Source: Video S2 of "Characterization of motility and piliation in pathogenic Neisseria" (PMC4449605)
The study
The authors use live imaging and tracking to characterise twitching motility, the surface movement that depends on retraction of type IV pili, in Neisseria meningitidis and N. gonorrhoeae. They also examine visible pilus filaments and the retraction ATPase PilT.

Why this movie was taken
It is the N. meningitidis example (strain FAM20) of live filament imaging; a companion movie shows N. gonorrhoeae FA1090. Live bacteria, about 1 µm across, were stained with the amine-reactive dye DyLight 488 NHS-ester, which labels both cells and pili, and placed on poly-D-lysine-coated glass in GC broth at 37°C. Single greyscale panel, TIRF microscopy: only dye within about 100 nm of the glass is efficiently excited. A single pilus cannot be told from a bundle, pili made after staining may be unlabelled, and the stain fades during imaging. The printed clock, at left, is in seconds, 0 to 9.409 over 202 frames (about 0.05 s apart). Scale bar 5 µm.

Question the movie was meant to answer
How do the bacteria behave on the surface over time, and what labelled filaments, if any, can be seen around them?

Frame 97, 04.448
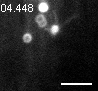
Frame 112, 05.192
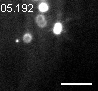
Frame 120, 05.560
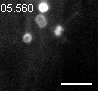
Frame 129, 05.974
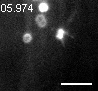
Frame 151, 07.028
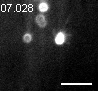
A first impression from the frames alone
Cell swings around a filament end at near-constant distance, as if on a fixed-length leash. Seen: by eye, cell centre to outer filament end is about 4.2–4.4 µm in frames 97, 98, 104, 110, 121, 127 and 129. Meanwhile the cell moves about 1 µm or more, drops and recontacts, and the bearing changes by roughly 30°. The end itself wanders by up to about 1 µm. The notes recorded no shortening, but not that the path is roughly an arc about the end. Inference: a nearly taut, end-attached pilus or bundle that is neither retracting nor paying out restricts the cell to a circle, so tangential movement could look like a directed run. A faint strand of similar reach at frame 161, with its end shifted toward the cell's new position, could be the same filament slipping along the glass.

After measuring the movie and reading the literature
Long pilus swings; fixed leash not shown
One crawling meningococcus carries a filament whose outer end stays about 4.5 µm away for roughly two seconds, but because that end also swings while the cell is almost still, and the cell's path is nearly straight, the movie does not show a cell circling on a fixed leash.

What cannot be tested comes first: there is no pilT-mutant movie, no force measurement, and no proof that the same filament is seen throughout. Everything below is one cell and one episode.

The first reader's filament is real and its reach is steady. In frames 97-129, 27 of 33 fits pass my criteria, giving 4.56 ± 0.19 µm from cell centre to end while bearing runs from 29° to 56°. My length window favoured constancy, so I removed it: the median stays at 4.55 µm over all 33 frames, but the spread grows to 0.49 µm and four fits are short. Over frames 88-129 there is no net shortening (+0.16 µm/s, CI -0.07 to 0.39). After 129 the visible length drops as the filament fades, which may be retraction or lifting from the glass.

The leash does not follow. The cell's route is nearly straight and runs across the filament, so any distant point lying at right angles stays at nearly constant distance. A made-up point on the opposite side does as well (SD 0.09 against 0.10 µm). A leash of this length would bow the path by only about 0.04 µm; the measured bend has the wrong sign. That test is weak, but it does not favour a leash.

The end is not a lasting anchor. Between frames 88-93 and 97-100 it moves 1.66 µm while the cell moves 0.28 µm; after 129 it moves 0.67 against 0.15 µm, from few frames. The sweep in frames 93-96 is visible by eye. Later the cell lies 5.8-6.4 µm from the supposed anchor. Against my reading, in frames 113-129 the end moves only half as far as the cell and is not carried with it. Brief sticking there remains possible.

A possible driver is visible: a short filament at the lower right turns from -55° to about -75° as the cell's motion turns from -48° to -72°. Pulling is inferred.

The gonococcal movie shows that a stationary end can be recognised: a tip spot stays in place in 59 of 62 frames while the cell moves 1.65 µm. The cell-to-tip distance changes there, so a constant-length leash repeats in 0 of 1 movies.

The paper pictures this filament in Figure 6B without tracking its end, and warns that TIRF cannot tell pulling from relaxed. The nearest opened paper filmed gonococcal pili and found no pause before retraction. What is left as new is one long meningococcal filament without net shortening for about 2 s: a lead only.

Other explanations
1. Taut, end-anchored leash confining the cell to a circle: about 8%. For: the end is comparatively still in 113-129 while the cell moves 0.99 µm. Against: wrong-sign curvature, equal constancy to a point on the opposite side, end swings with a nearly still cell, no lasting distance limit. The curvature test is weak and one release could explain the later distances, so it is not excluded for frames 113-129 alone.
2. Brief adhesion or drag of the end in 113-129 with no shown constraint on the path: about 50% as a sub-state of the best explanation. For: end not carried with the cell. Against: end still shifts 0.3-0.5 µm, near the heavy-tailed error.
3. Successive different filaments of similar length: about 20%. For: 4 of 33 fits are short (101, 102, 111, 112), several filaments are visible at once, and a second ray at 72-78 shows more than one. Against: similar bearing and length in neighbouring frames.
4. Filament rigidly carried by the cell in 97-129: about 3%; cross-filament slope -0.52 (CI -0.71 to -0.33), not +1.
5. Drift, splice or saturation artefact: about 4%; neighbour stable to 0.01 µm, no duplicates. The mobile cell is saturated and its centroid may shift when it lifts, so radial changes of about 0.1-0.2 µm are not trustworthy.

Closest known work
Nearest opened: PMC8914258 (passages). Gonococcal pili labelled and filmed at 50 ms; pili sometimes fluctuate between angular sectors; retraction follows elongation with no detectable pause; characteristic length 0.78 µm. Same: live pili that change bearing. Differs: gonococcus under an agar pad; here one roughly 4.5 µm meningococcal filament shows no net shortening for about 2 s. That duration, in one cell, is all that is left as new.
PMC4449605 (source, opened): same filament pictured, end not tracked.
PMC8132470 (passages): spring-pili model with many attached pili opposing one another (tug-of-war); model, no single leash.
Marathe 2014 tug-of-war: cited in PMC8914258, not found by search, not opened.
PMC4263163 (slingshot) and PMC8282333 (MSHA pili braking and anchoring in V. cholerae): search results only, not opened; different organisms and motion.

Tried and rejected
Changepoint fit and wide-sector fit were caught by vertical glow above the cell; the wide fit failed its null (no-filament F 295-567), so the sector was narrowed and revalidated. Regression for frames 142-161 rejected (8 points, slope 1.96). S1: automatic end-finder caught the halo; the tip-edge fit searched a small box that limits its spread, so it was rerun in a wide box: the brightest spot lies near the same place in 59 of 62 frames, 57 of the 60 with z>5. My earlier claim of agreement with free thermal rotation was dropped: fit error is of the same size.

